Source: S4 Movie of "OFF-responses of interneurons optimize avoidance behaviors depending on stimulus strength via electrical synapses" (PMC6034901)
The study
The authors give worms noxious stimuli of different strengths, record which avoidance behaviour follows (short reversal, long reversal or omega turn, a large reorientation), and test the genes and neurons involved. lin-32 encodes an atonal-family transcription factor.

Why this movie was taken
It shows muscle calcium imaging in freely moving lin-32 mutants; a companion movie shows animals with the same sensor without the mutation. Body wall muscles express GCaMP2 (Pmyo-3::GCamp2; brighter when calcium rises). In the drop test, a small droplet of sorbitol solution is placed by glass capillary in front of a forward-moving worm, which touches it with its nose tip. Images are greyscale, taken under added dim light to locate the pharynx. Clips carry printed labels for genotype and behaviour class. The caption mentions three types of avoidance behaviour, but one label reads "No reversal". Acquisition was 45 frames per second; playback speed, sorbitol concentration for this movie and scale are not stated. The blurred dark band in the opening frame is not identified.

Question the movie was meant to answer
How does calcium in the neck and body wall muscles of lin-32 mutants behave around the response to the drop?

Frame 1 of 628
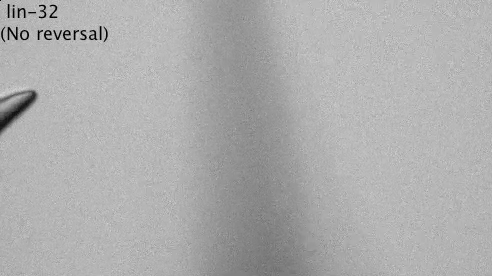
The worm moves by contracting body wall muscle in four lengthwise strips, which act as dorsal and ventral pairs. Motor neurons release acetylcholine to excite one side while GABA relaxes the opposite side, and calcium entering the excited muscle triggers contraction and brightens GCaMP2. Alternating dorsal and ventral activity, passed along the body, drives crawling; neck muscles also steer the head.

From other work, hyperosmotic sorbitol at the nose excites the ASH sensory neurons, whose output through command interneurons such as AVA switches the animal from forward to backward crawling. lin-32 encodes a proneural factor needed to form certain neurons, so a mutant may lack parts of the circuit linking sensation to movement. The drop tests whether neck and body muscles still change their calcium activity together when the nose is stimulated, and the label says that this animal will not reverse.

For now the animal is probably still crawling forward, before contact: only a tapered end, presumably the head, has entered view, and no droplet can be made out. The blurred band ahead may be the out-of-focus capillary. The dark edge along the tip comes from the added dim light, so this frame gives no reading of muscle calcium yet.

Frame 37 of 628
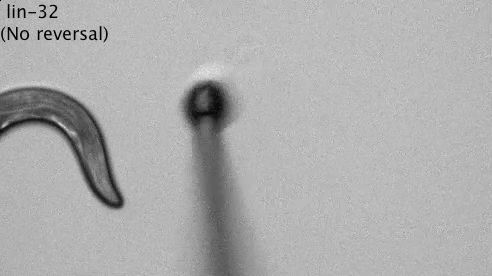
The lin-32 worm is still crawling forward, and its neck and front body muscles are carrying it through a deep bend. More of the body follows the head into view while the nose sweeps from one side to the other; by the end the very tip begins to curl back, the start of the next, opposite head swing. Bright streaks now line the inner, concave side of the bend, where the muscle is shortened. This is what GCaMP2 should show if calcium is high in the contracting side and low in the stretched, probably GABA-relaxed side, although bunching of muscle and light refracted at the body edge could add to it.

So before stimulation this mutant can still alternate its bends. The dark band is confirmed as the capillary: its tip has come into focus and a droplet has formed there. The nose has not touched it, so ASH has probably not yet been excited, and this bend is the pre-stimulus baseline rather than avoidance.

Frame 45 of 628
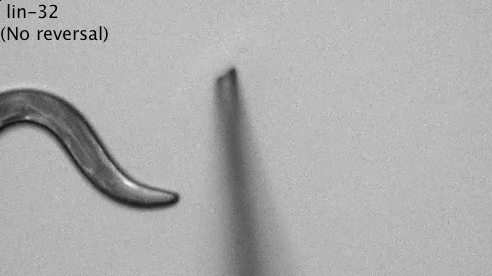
The worm has switched its head and neck bend to the opposite side while still crawling forward, so the next wave of muscle activity is starting at the front. The nose swings round, and a bright streak appears along the neck on the side that has just become concave and stays there as the head advances. The streaks in the earlier bend weaken as that stretch straightens, although the body further back remains curved. This swap strengthens the reading that GCaMP2 is reporting calcium in the shortening muscle, with acetylcholine probably driving that side and GABA relaxing the other; refraction could still contribute, since it also changes with curvature.

The droplet has left the capillary, probably onto the agar, where a pale patch beyond the tip soon fades. The nose has not reached that spot, so there is no visible contact, and this swing is best read as ordinary steering rather than a sorbitol response. Head and neck alternation therefore works in this mutant before stimulation.

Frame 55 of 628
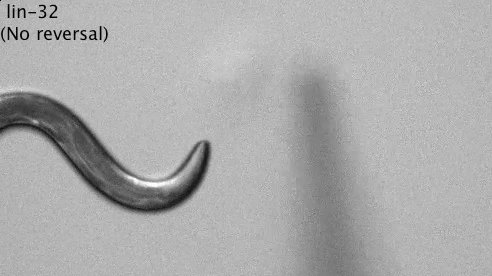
The worm's neck muscles are carrying through the head swing that had just begun, deepening it into a full bend while the body keeps crawling forward. The bright streak on the concave side now runs further along the bend and looks stronger, as expected if calcium is building up in the shortening muscle while the stretched side stays relatively quiet, though the tighter curvature also adds refraction. The bend further back persists in the opposite direction, so front and rear hold opposite phases of one wave, and no stretch of body is backing up.

A second droplet forms at the capillary and spreads over the agar close to where the first one soaked in, so the patch ahead of the nose has now been wetted twice, presumably with sorbitol. The capillary then lifts, leaving a faint mark. The nose is swinging toward the wetted area but has not clearly touched it. The deepening bend began before this second delivery, so it is better explained by ongoing steering than by ASH-driven avoidance.

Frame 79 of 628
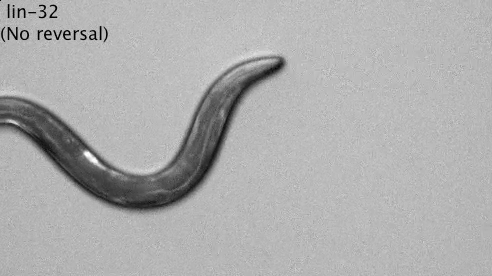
The lin-32 worm now meets the drop site and keeps crawling forward. The capillary touches down once more and withdraws for good, leaving a small mark on the agar. The nose enters the wetted area, reaches that mark and passes over it, after which the mark can no longer be seen, and the body keeps advancing at an unchanged pace of roughly 1% of body length per frame. The head then unbends and curves to the opposite side, while the large bend behind it stays nearly in place on the agar as the body slides through, as in forward crawling.

The neck streak fades as that stretch straightens, so muscle calcium is probably falling there in ordinary alternation. A discrete patch further back travels with the body; it is dim while its side is stretched and brightens as that side moves toward the inside of the next bend. The rise overlaps the moment of contact, but it begins before the nose reaches the mark and follows bend phase, so it is probably muscle entering its active phase rather than a response to the drop.

Either ASH or its downstream circuit is not triggering backward commands, or the response is still to come, since contact has only just occurred.

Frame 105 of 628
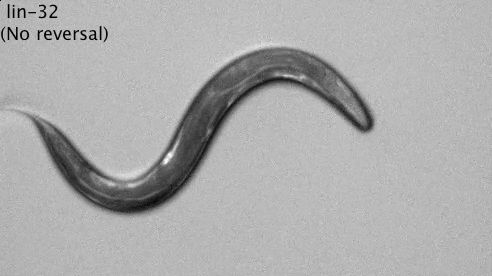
The lin-32 worm keeps crawling forward after passing over the drop, and its neck completes the switch to the opposite bend. As this curve deepens, a bright streak builds along its concave side, as expected if calcium is rising in the newly shortening muscle, though refraction still contributes. The nose tip briefly flicks the other way and then swings back, most likely a foraging head movement on top of the slower body wave.

The body slides through both bends until the tail comes into view, with no backing up or omega-like fold. Forward motor output therefore continues, which favours a failure to trigger the backward command, although the movie cannot say whether ASH, its downstream neurons or the dose of sorbitol is responsible.

The discrete bright patch rides with the body through the rear bend, so it belongs to one fixed piece of muscle. It stays bright all the way along the concave side and is only just beginning to move out of the bend, so its brightness still fits bend-linked calcium. Being near mid-body, it may be vulval muscle, where the myo-3 promoter is also active.

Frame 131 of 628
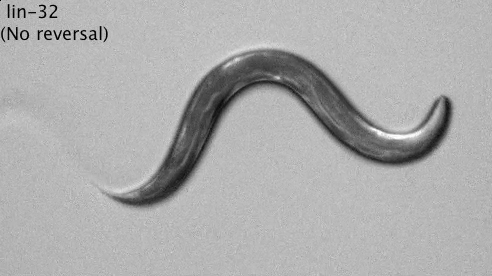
The lin-32 worm begins its next head swing, and the neck muscles on the newly concave side appear to become active as it keeps crawling forward. The nose tip curls first, then the bend spreads back into the neck and a bright band strengthens along its inner side. The band is one-sided, fitting excitation of one muscle set while its opponent relaxes. It is broader than the preceding streak on the opposite side, but the uneven lighting prevents reading this as a larger calcium rise.

The middle bend stays nearly fixed on the agar while the body slides through it and the tail follows. Its bright inner side now lies in muscle further back, so activity probably passes rearward from segment to segment. The discrete patch reaches the outer, stretched side of this bend and dims strongly, keeping less than half of its excess over the surrounding body. That is how relaxing muscle should look, although a slight tilt or a darker convex edge could add to the dimming.

With no backing up or fold onto the body, this deep head bend is best read as locomotion, not a delayed omega turn. Front-to-rear coordination therefore persists after the drop.

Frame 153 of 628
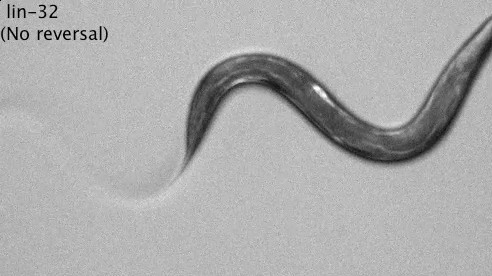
The lin-32 worm finishes its head swing and keeps crawling forward. The nose curls slightly further, then the neck muscles let the head straighten until its tip leaves view. The broad neck band weakens to a thin edge as that stretch unbends, consistent with calcium falling there, although the change in curvature also alters refraction. Meanwhile a streak appears on the concave side of the rear bend, in posterior muscle that has just slid into it. This supports calcium activity being handed rearward, as B-type motor neurons do in forward crawling.

The mid-body patch brightens again and becomes compact as it leaves the stretched side of the rear bend and nears the inner side of the front one, the same phase at which it brightened around the time of contact. With no drop here, this supports bend phase rather than sorbitol as the cause. Vulval muscle would fit, since in other work its calcium transients are phased with body bends (PMC5142809); so would strongly labelled body wall muscle.

The tail follows the body's track without backing up, so there is still no delayed reversal.

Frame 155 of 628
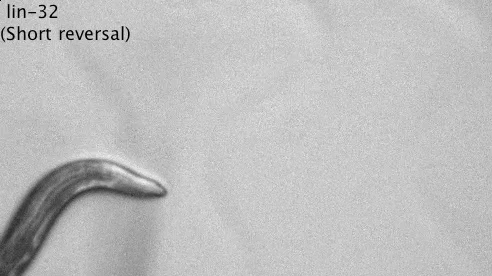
A new trial begins here, with a lin-32 worm that, according to its label, will answer the drop with a short reversal; whether it is the same animal is not stated. The first trial ended with its worm still crawling forward, so the jump in posture is a cut and not a movement.

If the label holds, the mutation does not abolish backward movement. The mutant can still link nose stimulation to the backward command, at least sometimes, and the earlier failure would be variable or dose-dependent rather than a complete block.

For now the head and neck are bent to one side, probably in ordinary forward crawling before contact. No capillary or droplet can be made out; the blurred shadow beside the head may be a mark in the plate. The front of the head is pale, but not only on the concave side, so this may be transparent tissue around the pharynx rather than high muscle calcium. This posture serves as the baseline for the coming response.

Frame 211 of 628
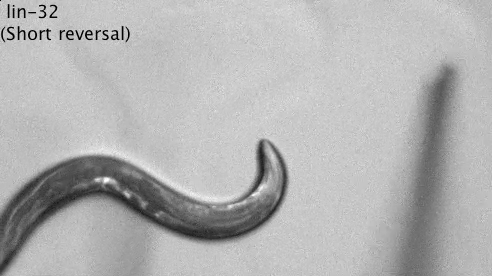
The lin-32 worm is still crawling forward, and its neck muscles turn one bend into a deep opposite head swing. The nose curls first and the bend then spreads back into the neck, while the arch behind stays nearly fixed on the agar as the body slides through. As the neck shortens on its new inner side, a narrow bright streak forms there, consistent with local calcium entry driven by acetylcholine, though refraction may add to it.

Brighter patches line the inner side of the rear bend and become clearer as that muscle slides into it, but they move forward with the body and the leading ones are still bright as they leave the curve. They may be strongly labelled muscle cells or calcium decaying slowly, so they do not trace the wave cleanly.

The capillary now arrives well ahead of the nose, while the shadow beside the body stays put and so belongs to the background. With no contact yet, this swing is pre-stimulus steering, and forward motor output again looks intact.

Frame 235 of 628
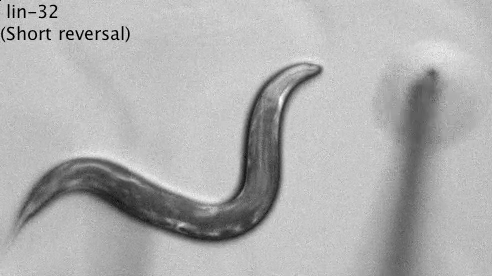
The lin-32 worm is still crawling forward, and its neck muscles have handed the head swing to the opposite side. The head first straightens; then its tip bends the other way, and a narrow bright streak appears along the newly concave side of the neck and strengthens as the curve deepens. Calcium is probably rising in that muscle, though refraction still adds to it. The streak from the previous swing fades as that stretch unbends.

The bend behind the neck stays nearly in place as the body slides through and the tail enters view. The bright patches now lie on its outer, stretched side, weaker but still visible. This favours strongly labelled muscle with some bend-related change over calcium alone.

The droplet forms and spreads on the agar only at the end, still ahead of the nose. Because the head turn began earlier, and sorbitol is not volatile, this is ordinary steering before ASH is likely to be excited; no reversal has begun.

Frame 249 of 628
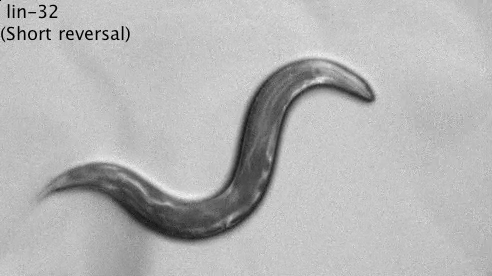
The lin-32 worm completes the forward head swing it had begun: its neck muscles hold the inner side shortened and the curve deepens as the nose advances and dips. The bright neck streak stays with the same stretch of muscle and holds roughly the same strength while the local bend deepens by about half. It becomes patchier and weaker only at the end, as that stretch begins to unbend and the deepest curve passes rearward. The signal therefore follows local bending without a clear lead or lag, although so strong a signal may be too near the top of the display range to show a further rise, and refraction would follow curvature too.

The body keeps sliding through the middle bend, carrying the bright patches forward along its outer side, while a streak behind them enters the inner side and becomes clearer, as expected if activity passes rearward.

The first film of liquid fades, and the capillary delivers another droplet that spreads before it withdraws. The faint patch left behind lies ahead of the nose, with no visible contact. No backward command is evident yet.

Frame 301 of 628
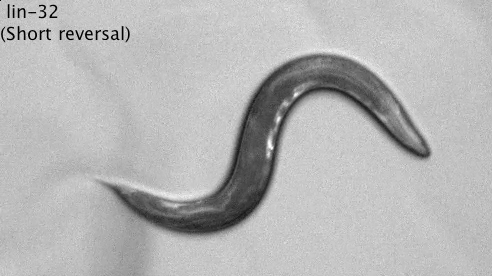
The lin-32 worm probably meets the drop, and its forward crawling briefly gives way to a very small slip backward. The nose enters the area where the film had spread, its tip flicking outward there, although the liquid itself is no longer visible. The mid-body patches, and with them the whole body, then slide back along the track by about 3% of body length in roughly a third of a second (at 45 frames per second), and the nose draws out of the area. The body pauses, then creeps forward again with the tail following, while the nose curls firmly the other way and straightens. The timing just after entry fits a weak, aborted ASH-driven backward command, but a spontaneous pause with foraging is also possible.

The neck streak fades early and stays weak although the front bend persists, so curvature alone does not explain it and neck calcium has probably fallen. The mid-body patches brighten as they reach the concave side and stay bright through the slip, supporting a calcium contribution on top of strong labelling. The neck shows no sustained one-sided rise, and no omega fold develops.

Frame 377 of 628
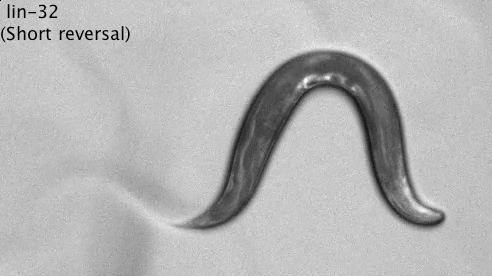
The lin-32 worm now makes a clear but very brief reversal, then crawls forward on a new heading. The body advances and carries the outward-swinging head back into the area where the film had spread; then nose, mid-body patches and tail all slip back along the track by about 11% of body length in roughly 0.4 s, taking the nose out of that area again. This coordinated retreat shows that the mutant can still generate backward output, probably through AVA and A-type motor neurons. It is the second entry into the drop site to be followed by backing, and this retreat is about three times longer than the earlier slip, which fits sensory drive that adds up over touches, although no liquid is visible and contact remains inferred.

The bright band on the head's concave side fades as the head straightens during the retreat, so no sustained neck calcium rise accompanies it. The nose starts to curl the opposite way while the body is still backing, and renewed forward crawling carries the front body around a deepening arch that leads away from the drop site, but never into an omega fold. A fresh neck streak with the next head swing suggests that ordinary alternation has resumed, although refraction contributes. Mid-body patches stay bright throughout, so they do not specifically report reversal.

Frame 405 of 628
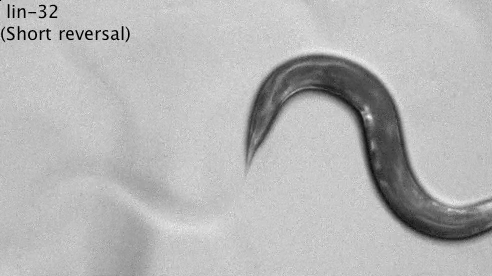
The lin-32 worm has fully returned to forward crawling, and its body muscles are passing the bend rearward without a second retreat. The head straightens and leaves view, the front body follows around the bend behind it, and the tail slides steadily along the body's track into the arch, which stays nearly fixed on the agar. The backward command was therefore transient, and forward drive, probably through AVB and B-type motor neurons, has taken over again.

The mid-body patches shrink into a row of separate, dimmer spots as that muscle leaves the concave side and lengthens. This strengthens the case that falling calcium changes their signal on top of strong labelling, although less bunching of the muscle or a slight tilt would also dim them. Posterior muscle now entering the inner side gains a thin bright line, as a rearward-travelling calcium wave would produce, but it hugs the body edge, so refraction may explain much of it. With the head gone, neck calcium can no longer be followed.

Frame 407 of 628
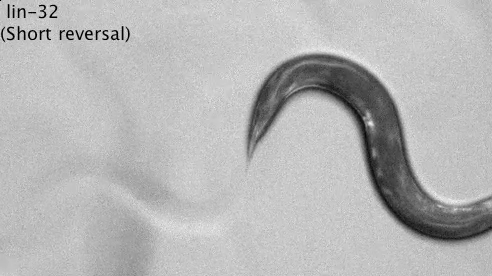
The lin-32 worm is simply continuing to crawl forward, with no new behaviour in this very short interval. The tail tip draws slightly further into the arch and the mid-body patches advance by a similar small step, while the bends keep their place on the agar. Forward drive therefore still holds after the brief reversal, with no sign of a second backward command or an omega fold.

The patches keep about the same brightness and spacing, and the thin line along the inner edge of the posterior bend is unchanged, so no new calcium change can be read in the muscle still in view. That is expected, because the body has moved only a small fraction of a bend and each muscle is at nearly the same phase of its contraction cycle. The head remains out of view, so neck calcium after the reversal is still unknown.

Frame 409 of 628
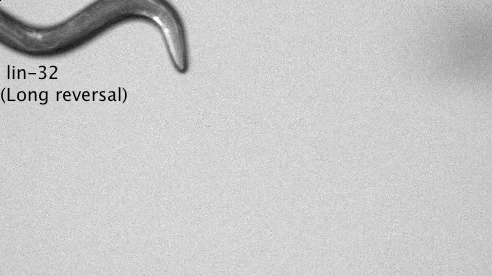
A third trial starts here, with a lin-32 worm labelled as a long reversal, so the jump in posture is a cut and the earlier trial ended in forward crawling. Whether this is the same animal is not stated. If the label holds, the mutation spares not only a brief retreat but also a sustained backward command, probably maintained by AVA and A-type motor neurons, and the three outcomes would show a variable response rather than a lost one.

For now the neck muscles hold the head in a firm bend, probably part of forward crawling. A bright streak runs along the concave side of the neck and head, while the stretched side stays dark. This fits high calcium in the shortened muscle, though pale head tissue and refraction may add to it. A weaker patch marks the next bend back. No droplet is visible, and the distant blurred shadow may be the capillary or only background, so this one-sided neck signal is the pre-stimulus baseline.

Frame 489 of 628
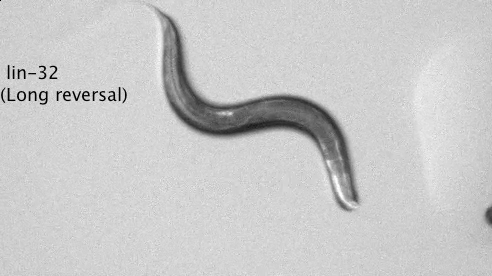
The lin-32 worm is still crawling forward, and its neck muscles drive two successive head swings before it meets the drop. The head unbends, curls to the opposite side, then swings back; each time a narrow streak appears along the newly concave side, and it is brightest as the second bend deepens. Calcium is probably rising in alternating muscle sets, with refraction adding to it. As the head then straightens, the streaks give way to a broad pale area with a sharp rear border. This is more likely clear tissue around the pharynx, in front of the darker intestine, than a muscle calcium surge.

The mid-body patch is faint in straighter body and brightens on the concave side of the next bend, again favouring a calcium contribution on top of strong labelling.

The distant shadow was indeed the capillary: it deposits a broad film of liquid on the agar and withdraws. The nose has not reached the film, so ASH is probably not yet excited, and no backward command is visible.

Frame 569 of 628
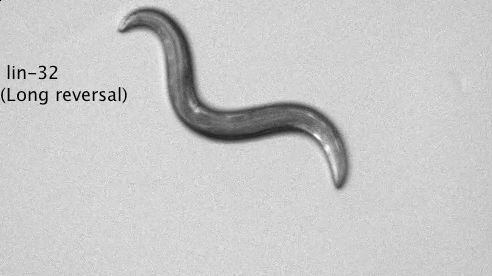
The lin-32 worm now makes a sustained, coordinated reversal, so this mutant can still hold the backward command. It first crawls forward through two head swings and brings the nose to the film's former edge, although the film has already faded, so contact is inferred. The body then slips back a little and almost stops while the head straightens, before tail, mid-body patch and nose retreat quickly along the incoming track. The delay would fit command neurons switching from AVB to AVA, but neither is recorded.

The bends stay nearly fixed on the agar while the body slides backward through them, and the tail leads into a new curve, as expected if A-type neurons drive a tail-to-head wave. Neck streaks are thin on both sides around the pause. As the neck backs into the bend, a patchy, strong streak develops on its concave side. Calcium is probably rising with local shortening, though refraction contributes; this resembles ordinary one-sided activity rather than a whole-neck surge. No omega fold forms.

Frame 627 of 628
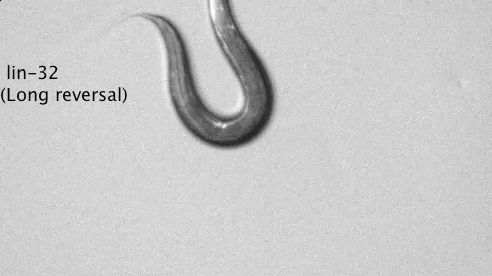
The lin-32 worm ends its long reversal and turns its head deeply to the opposite side, so forward crawling resumes on a greatly changed heading. The turn begins before the backing ends: the body backs by roughly another fifth of its length while the head straightens and starts to curl the other way. The tail then holds still as the curl deepens; next the nose leads, the tail is drawn forward with its slender whip trailing, and the body follows into a hairpin. The nose never closes onto the body, so this is a wide, omega-like turn rather than a full omega fold.

The old neck streak breaks up into spots, and a new one strengthens along the freshly concave side, stays strong through the deep turn and then thins. Calcium has probably switched to the opposing muscle, with refraction adding to it. The pale head also brightens on its inner side and stays bright for a while after that stretch has unbent, so slow calcium decay, clear pharyngeal tissue and refraction cannot be separated there. In other work, neurons associated with turning include RIV, SMB and SAA (PMC10617738). The mid-body patch dims during backing and brightens again on entering the inner side, as calcium-linked signal should. This mutant can therefore still link reversal, strong one-sided neck activity and reorientation.

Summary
The worm crawls by contracting muscle on one side while the opposite side relaxes, passing the bend along the body. Noxious input, probably through ASH, can switch forward drive to backward. Three lin-32 trials are shown, lasting about 3.4, 5.6 and 4.9 s if every frame acquired at 45 per second was kept.

- Frames 1–153, no reversal: Liquid spreads ahead at frames 39 and 51. The worm passes over the site (about 67–77) at an unchanged pace and keeps crawling forward.
- Frames 155–407, short reversal: After delivery (233–247), the nose enters the wetted site and the body slips back about 3% of its length (271–283). It enters again and retreats about 11% (327–345), then crawls forward on a new heading.
- Frames 409–627, long reversal: Near the faded film's edge the worm slips back about 5% of body length (515–527), pauses, then backs by roughly half a body length (about 537–593). The head begins a deep, wide turn before backing ends, and forward crawling resumes.

Throughout, Pmyo-3::GCaMP2 neck signal favours the concave side, and its side-to-side difference follows neck curvature closely (correlation about 0.8–0.9 in each trial), consistent with calcium in shortening muscle.

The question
The movie answers this partly. Neck and body muscle signals in these lin-32 mutants mostly alternate with bending: frames 37–153 show this without reversal. Around the short reversal, the neck streak fades and no sustained rise accompanies retreat (249–377). In the long reversal, thin streaks flank the nearly straight neck during the pause. A strong one-sided streak follows as the neck backs into a bend (547–569), then switches sides in the turn (585–627). I saw no clear whole-neck surge at contact.

In the companion movie without the mutation, the omega-turn clip differs: both sides of the neck stay bright together around the drop and the start of backing, before one side dominates in the turn. Its short and long reversal clips show no such strong two-sided signal. This fits a two-sided neck signal accompanying the strongest response, but with one clip per class and no lin-32 omega turn to compare, the movies cannot show what the mutation changed.

Contact in the reversal trials is inferred, and brightness mixes GCaMP2 with added light, refraction and pharyngeal tissue.

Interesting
1. Two entries into the drop site, two retreats. In the short-reversal trial each entry of the nose is followed by backing, and the second retreat is about three times longer (271–283, 327–345). ASH drive might add up over touches, or the head might reach more liquid the second time. Confidence is moderate for the sequence, low for the cause. Repeated drops with ASH and AVA calcium recording would test this.

2. The neck straightens before the long reversal. Thin streaks lie on both sides during the pause (517–543), weaker than the two-sided signal in the companion omega clip. This could be weak co-contraction, or release of both sides with edge refraction. Confidence is low. Ratiometric imaging of both neck sides, plotted against curvature over many trials of each genotype and response class, would separate these.

3. A fixed mid-body patch follows bend phase. It brightens when its side is concave and dims when stretched in the first and third trials (correlation with bend about 0.8 and 0.7), with or without a drop; a row of patches in the second trial behaves similarly but less cleanly. It could be vulval muscle, whose calcium is phased with body bends in other work (PMC5142809), or strongly labelled body wall muscle. Confidence is moderate for a calcium contribution, low about identity. A vulval muscle marker and cell-resolved imaging would identify it.

